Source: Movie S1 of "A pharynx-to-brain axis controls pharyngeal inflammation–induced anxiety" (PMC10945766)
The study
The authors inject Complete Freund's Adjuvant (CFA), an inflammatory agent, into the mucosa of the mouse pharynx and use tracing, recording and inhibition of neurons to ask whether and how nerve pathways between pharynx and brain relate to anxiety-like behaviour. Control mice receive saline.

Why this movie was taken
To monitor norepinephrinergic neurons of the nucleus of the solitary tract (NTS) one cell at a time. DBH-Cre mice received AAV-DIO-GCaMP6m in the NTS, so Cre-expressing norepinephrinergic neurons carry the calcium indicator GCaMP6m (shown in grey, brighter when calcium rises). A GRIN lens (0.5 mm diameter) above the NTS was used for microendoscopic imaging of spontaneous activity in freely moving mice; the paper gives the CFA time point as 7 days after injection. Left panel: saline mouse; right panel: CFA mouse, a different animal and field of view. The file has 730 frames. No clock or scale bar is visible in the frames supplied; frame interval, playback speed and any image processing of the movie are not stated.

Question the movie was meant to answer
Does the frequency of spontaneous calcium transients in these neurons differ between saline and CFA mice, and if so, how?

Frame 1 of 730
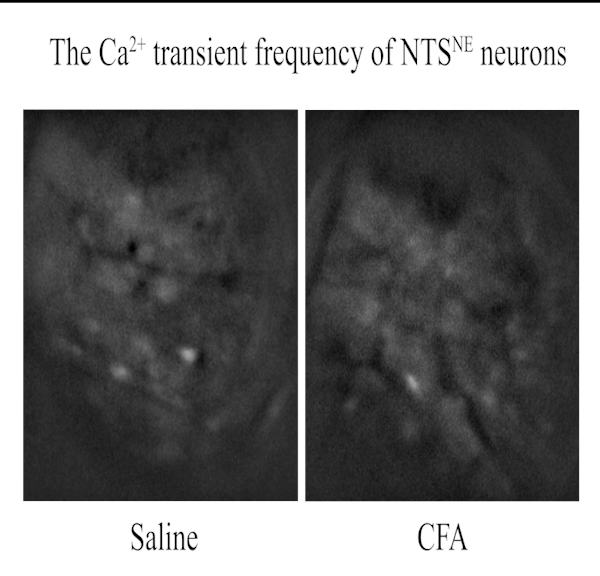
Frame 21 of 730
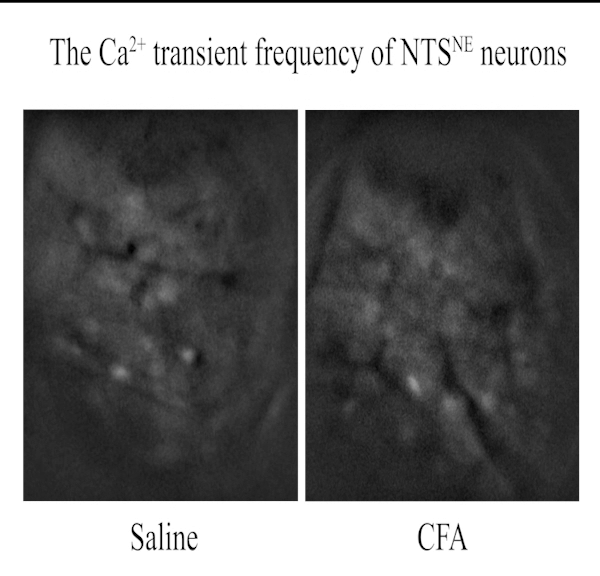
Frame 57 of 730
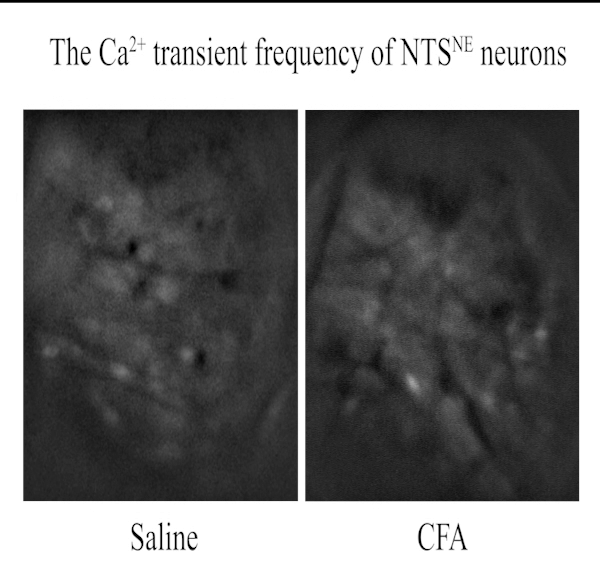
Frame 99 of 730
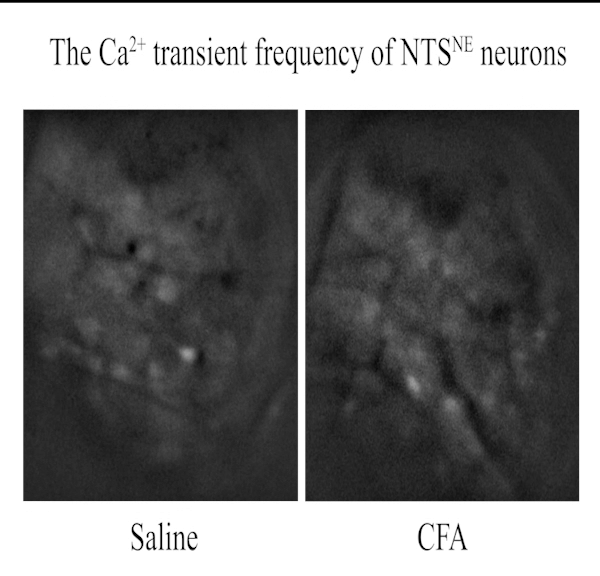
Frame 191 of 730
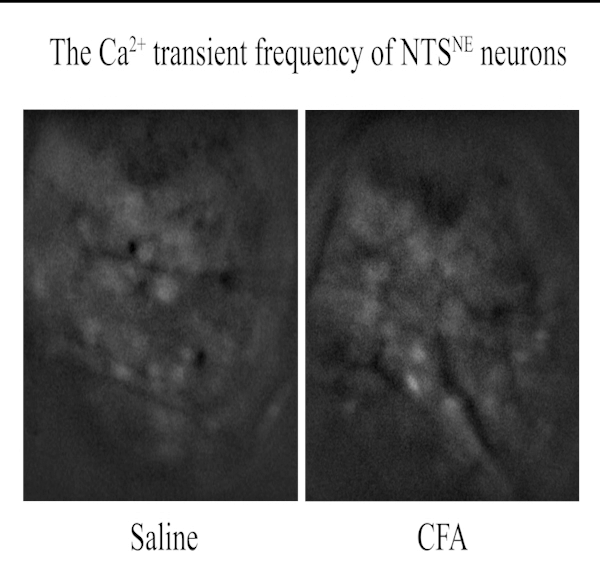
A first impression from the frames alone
One norepinephrinergic neuron bursts at alternating short and long intervals, as if on a slow clock that skips beats. Seen: bursts peak near frames 83, 229, 307, 465, 543 and 709, giving intervals of about 146, 78, 158, 78 and 166 frames. The same soma is already bright and fading at frame 1, so an earlier burst probably preceded 83 by a little over 80 frames, extending the short-long alternation. The long intervals are close to twice the short ones. Inference: the cell may fire in doublets, or follow a rhythm of about 78 frames with every third beat failing or subthreshold. Intrinsic pacemaking, a slow afterhyperpolarisation, or a rhythmic visceral or behavioural input (such as swallowing or bouts of movement) could produce this. Six peaks plus one truncated event are few, and this cell was picked out because it is conspicuous.

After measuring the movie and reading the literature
One neuron's bursts are real; clock not shown
A single norepinephrine neuron in the control mouse flashes six times at long-short-long-short-long spacings, but five gaps in one cell, uneven when timed from the start of each flash, are too few to show that it runs on a clock that skips beats.

First, what cannot be decided: the claim of a clock needs a longer record of this cell, its behaviour, and slice recordings. None is available. Everything below rests on one cell, six bursts and five intervals.

The bursts are real. In the saline mouse, one neuron brightens at frames 83, 229, 307, 465, 543 and 709, six of six where the first reader put them. Its branched neurite lights with the soma, the panel stays flat, and residual movement is a quarter of a pixel at most.

The clock is not shown. A calcium peak marks the end of a burst, and these take 8 to 24 frames to climb. Timed from onset, the intervals are 143.5, 85, 157, 65 and 176 frames. They still alternate, but the short ones are unequal and adjacent long/short ratios run from 1.7 to 2.7. On onsets, irregular processes fit a grid as well in 16-25% of simulations, and the autocorrelation near 78 frames is no higher than surrogates give. Five intervals alternate by chance 27% of the time. The empty slots hold no small rise, which rules out subthreshold beats but not wholly failed ones.

Several measurements favour the first reader. On peaks the grid test gives p 0.03-0.06 before allowing for selection. If an unseen burst came just before frame 1, that falls to 0.015; if it came 20-30 frames earlier, as the neurite already at baseline suggests, the fit loses significance. This dating is rough: soma brightness argues for a later burst than the neurite does. Intervals are also more even than a Poisson process would give (p 0.03), so some recovery gap or regularity is likely. And the test would miss a loose clock: power is 87% at 4 frames of jitter but 24% at 8.

I therefore favour non-clocked bursting that happens to alternate, at about 70%, with pairing at 15% and a clock at 10%. The cause is untested. None of 14 other saline regions rises with this cell, while its own neurite does, so no shared drive is visible. Movie S2 is another region and cannot settle it.

The source paper reports frequency only; Fig. 3I traces look irregular, and Fig. S16 and S7 add nothing on these cells' timing. The nearest paper opened shows NTS neurons in slices with repeated active phases that are rarely periodic, 7 of 33 in mice. What is left as new is a single example in an identified norepinephrinergic cell in a moving mouse. The authors' 17-minute recordings could decide it.

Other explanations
1. Skipped-beat clock near 78 frames (about 10%). For: peak intervals near 1:2, peak-based p values above. Against: onset timing, autocorrelation, no subthreshold rises (a wholly failed beat would leave none), and the likely date of the earlier burst.
2. Burst pairing or alternation without a clock, for example slow afterhyperpolarisation (about 15%). For: 5 of 5 intervals alternate by every measure. Against: only two full pairs; the earlier interval seems intermediate (about 103-113, uncertain); burst size does not correlate with the preceding (rho -0.3) or following (rho 0.3) interval, n = 5, p 0.62, too few to test.
3. Visceral or behavioural drive: untestable, no behaviour shown; it could underlie rival 2 or irregular bursting. In 0 of 14 other saline regions did activity rise with the onsets (circular-shift p 0.10-0.99); the positive control, this cell's own neurite at (320,153), did.
4. Motion, focus or display artefact (below 2%): excluded as far as checks allow.
5. Two overlapping cells taking turns (about 3%): the same soma and neurite light in 6 of 6 bursts.

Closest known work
Nearest: PMC7982836 (opened), slice recordings from NTS. Same: single NTS neurons alternate active phases and silence, unsynchronised with neighbours, mostly not periodic (7 of 33 mouse and 4 of 65 rat phasic units rhythmic; mouse phasic frequency 0.052 Hz). Differs: spikes ex vivo, cells not identified as norepinephrinergic, probably slower, no long-short alternation in the passages read. Left as new: one example, in an identified norepinephrinergic cell in a moving mouse.
PMC10945766 (source, opened): same cells, frequency only.
Not opened, search abstracts only: PMC10162360 (catecholamine NTS neurons and noxious stimuli), PMC8607911 (spike-scale pacemaking), PMC13524380 (~0.02 Hz locus coeruleus rhythm in sleep).

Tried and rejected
Motion or display artefact: rejected. Subthreshold beats at empty slots: not found, while the same method found 6 of 6 bursts. Shared drive with other saline regions: not found, positive control worked. Autocorrelation: no excess. Burst size versus interval: no relation, n = 5. Movie S2: uninformative. Post-hoc 0.0015 pattern probability: set aside as fitted to the data, but reported. Soma decay fit at frame 1 hit its baseline bound, so it was not used to date the earlier burst. Correction to my first version: neurite decay reached the frame-1 level in five complete events, not four, and the last event was cut off by the end of the movie; the earlier-burst interval is now about 103-113 frames and less certain.

